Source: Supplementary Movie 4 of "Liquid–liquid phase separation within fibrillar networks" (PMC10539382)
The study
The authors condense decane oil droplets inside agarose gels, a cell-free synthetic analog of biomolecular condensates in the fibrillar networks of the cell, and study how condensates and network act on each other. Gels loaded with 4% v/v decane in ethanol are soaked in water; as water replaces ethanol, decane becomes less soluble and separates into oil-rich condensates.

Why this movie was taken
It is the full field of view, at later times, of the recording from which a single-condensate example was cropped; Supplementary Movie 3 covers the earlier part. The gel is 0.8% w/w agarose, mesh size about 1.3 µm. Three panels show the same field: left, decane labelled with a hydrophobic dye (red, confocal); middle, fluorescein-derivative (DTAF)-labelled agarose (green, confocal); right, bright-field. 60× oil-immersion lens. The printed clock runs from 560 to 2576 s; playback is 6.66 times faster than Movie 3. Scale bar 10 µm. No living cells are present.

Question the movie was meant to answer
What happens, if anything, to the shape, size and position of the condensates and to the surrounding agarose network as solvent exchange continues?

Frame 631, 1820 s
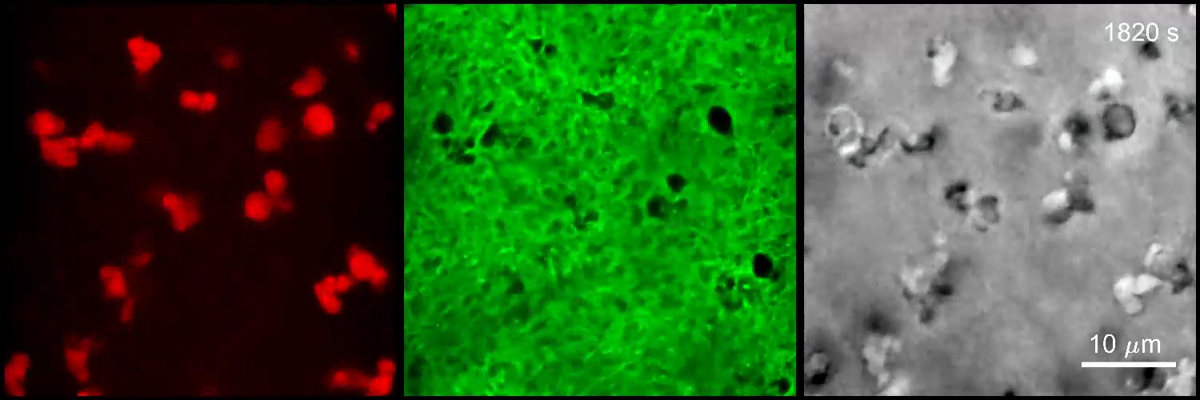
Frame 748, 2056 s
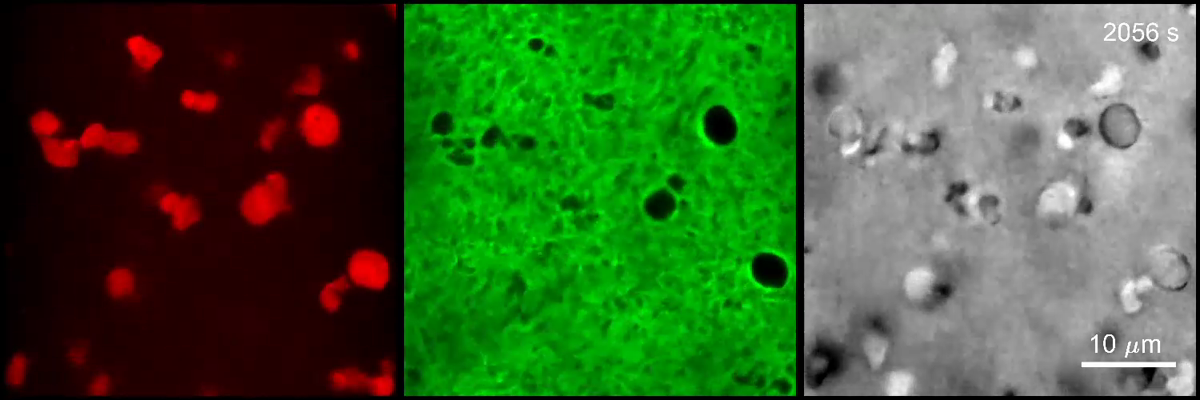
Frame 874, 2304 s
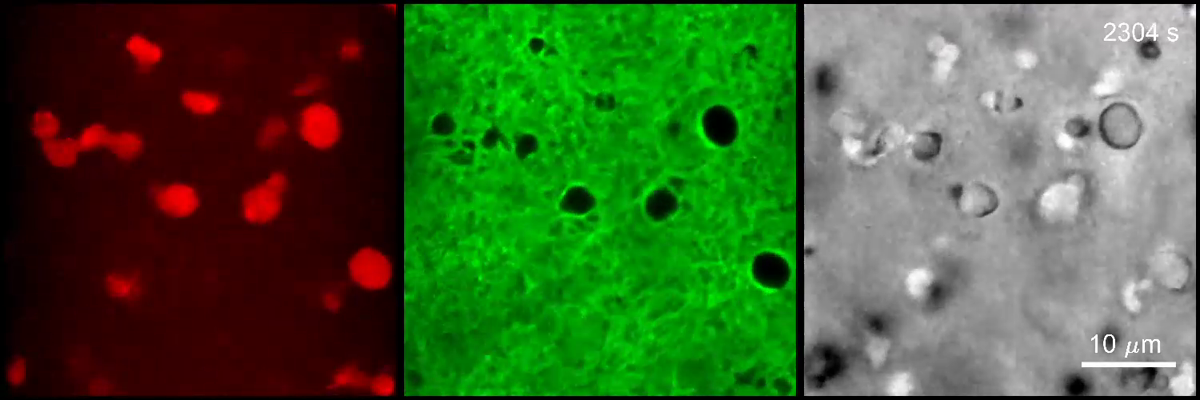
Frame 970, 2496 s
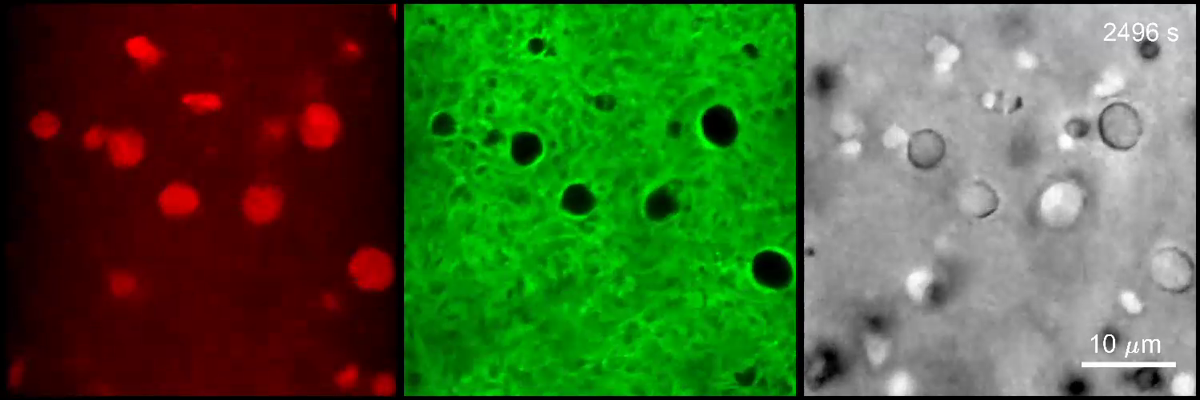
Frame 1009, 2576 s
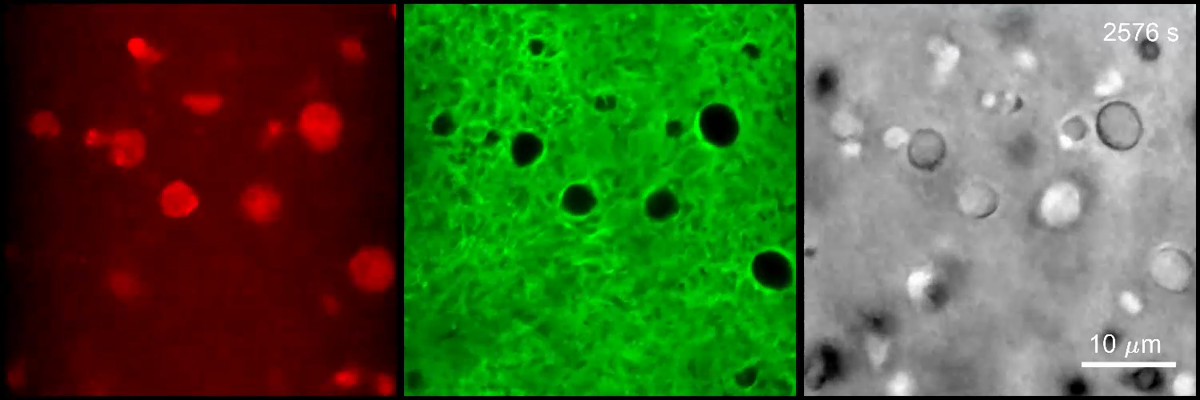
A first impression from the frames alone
Capillary coarsening through pore threads: one lobe drains into a wider neighbour through the mesh. Seen: drops widen in the same seconds that an adjoining lobe or neck is lost (upper right about 1924 s, lower right about 1988 and 2472 s, left cluster about 2448 s, right-of-centre about 2412 s). In the left cluster a visible oil bridge thins before the lobe vanishes. Established: oil in a narrow pore has higher Laplace pressure than oil in a wide cavity. Inference: coarsening goes by hydraulic flow through connected oil rather than by molecular diffusion or whole-drop coalescence, so the branched early shape sets which drops can grow.

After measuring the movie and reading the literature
Linked oil lobes empty into one round drop
In four of the five moments checked, an oil drop in a gel swelled within seconds while a neighbouring lobe shrank, most likely because oil flowed between them, and at two places a small bead of oil was left behind.

Branched oil bodies fill the pores of this gel, and late in solvent exchange they collapse into round drops. The first reader proposed drainage: narrow lobes empty through connecting oil into a wider cavity. The test that would settle it, an oil balance in three dimensions, cannot be run on one-plane movies, and sphere estimates balance at none of three sites.

What is seen is the timing. Receiver gain accompanies donor loss in four of five named events. At the lower right, between 1984 and 2000 s, the drop grows from 10.8 to 14.4 um2 in the dye channel while its lobe falls from 8.9 to 6.0, and the agarose hole grows from 5.9 to 9.7. A second lower-right step at about 2470 s shows only in the hole and in bright-field. In the left cluster a lobe falls from 8.5 um2 to nothing in the dye channel over 2300-2456 s as the drop at the other end grows from 7.2 to 11.9, and the link thins and breaks. The upper right steps at 1916-1936 s, with no visible bridge. Right of centre the lobe goes but the drop does not measurably widen.

Lobes do not simply vanish: in bright-field a bead persists at both donor sites followed. Some dye-channel loss is oil leaving the optical plane, or dye fading; an isolated drop fades in red while its hole stays constant. Also against a complete account: the upper-right drop grows at 1752 and about 2500 s with no donor found, and one right-edge lobe disappears with no receiver found. Three uninvolved-hole comparisons stay flat, a fourth grows.

Flow through connected oil remains the best account of the four positive events (0.8). It rests on timing, on visible attachment at three of four sites, and on a diffusion estimate more than ten thousand times too slow (inference, constants). Pressure and fibril breakage were not measured. Movie 10 repeats the behaviour; Movie 11 shows only merging lobes.

The core is in the source paper. Fig. 1b shows the same lower-right event as fluid rearrangement after fracture, Fig. 3 shows side lobes lost as a drop rounds up, Fig. 2 argues for redistribution, and the replies describe a continuous body collapsing and exclude Ostwald ripening. What is left is two stranded beads after link breakage, resembling snap-off and disconnection in rock. Bead slopes before and after detachment overlap, so arrest by pinch-off is not shown. That early branching selects winners is untested.

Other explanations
1. Out-of-plane motion: lobes sink or rotate while the drop's equator comes into focus. FOR: one confocal plane; beads persist in bright-field at 2 of 2 sites looked at; volumes do not balance; an isolated drop fades in red with its hole unchanged. AGAINST: the lower-right donor also shrinks in bright-field and three uninvolved-hole comparisons are flat. Contributes; 0.15 as main cause.
2. Molecular diffusion (Ostwald ripening). FOR: slow shrinkage between jumps and the unassigned loss of the right-edge lobe. AGAINST: seconds-long steps, rate argument, and the authors report no ripening up to 2 h. The detached-bead test does NOT discriminate: lower-right slope 0.10+-0.16 um2/100 s after detachment against -0.14+-0.05 in 2200-2450 s while linked; left bead -0.03+-0.07 against -0.15+-0.14. 0.03.
3. Coalescence of separate drops. FOR: no bridge seen at upper right. AGAINST: visible link in the left cluster. The authors themselves call collapse of a continuous body coalescence, so this is partly wording.
4. Network strain squeezing a lobe without transfer (a referee's point). AGAINST: link thinning and breaking in the left cluster. Not excluded at upper right.
5. Dye fading or display scaling. AGAINST as sole cause: steps appear in green holes and bright-field. It does affect late red areas.

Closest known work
Nearest: PMC10539382 (source; opened): same process and partly the same object. Left as new: only the donor-receiver timing for late events and the stranded beads (2 sites).
PMC7776970 (opened, searched passages): gas in rock retracts from narrow high-pressure regions to fill pores, leaving permanently disconnected ganglia. Same retraction and disconnection; differs in rigid rock, three phases and imposed injection.
PMC5507864 (opened, searched passages): snap-off traps a non-wetting phase when a throat closes. Same detachment idea; differs in rigid rock and driven imbibition.
PMC12776658 (not opened, abstract opening only): theory of phase separation in elastic networks.

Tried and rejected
Whole-trace correlation of receiver and donor steps: paired r -0.25, -0.26, -0.40 and +0.12; unpaired from -0.22 to +0.32. Weak, so only windowed steps were used; the windows were chosen around the reader's times, not blind. In the left cluster the largest donor step (2448 s) and largest receiver step (2324 s) do not coincide. Red donor area at 2472 s showed no change; bright-field and the hole did. Sphere volume balance does not close. Bead-slope test before/after detachment does not discriminate. An isolated top bead's bright-field area drifted +0.34+-0.04 um2/100 s, showing slow drift in that measure. Movie 10 segmentation merges bodies in some frames, so only end points were used.

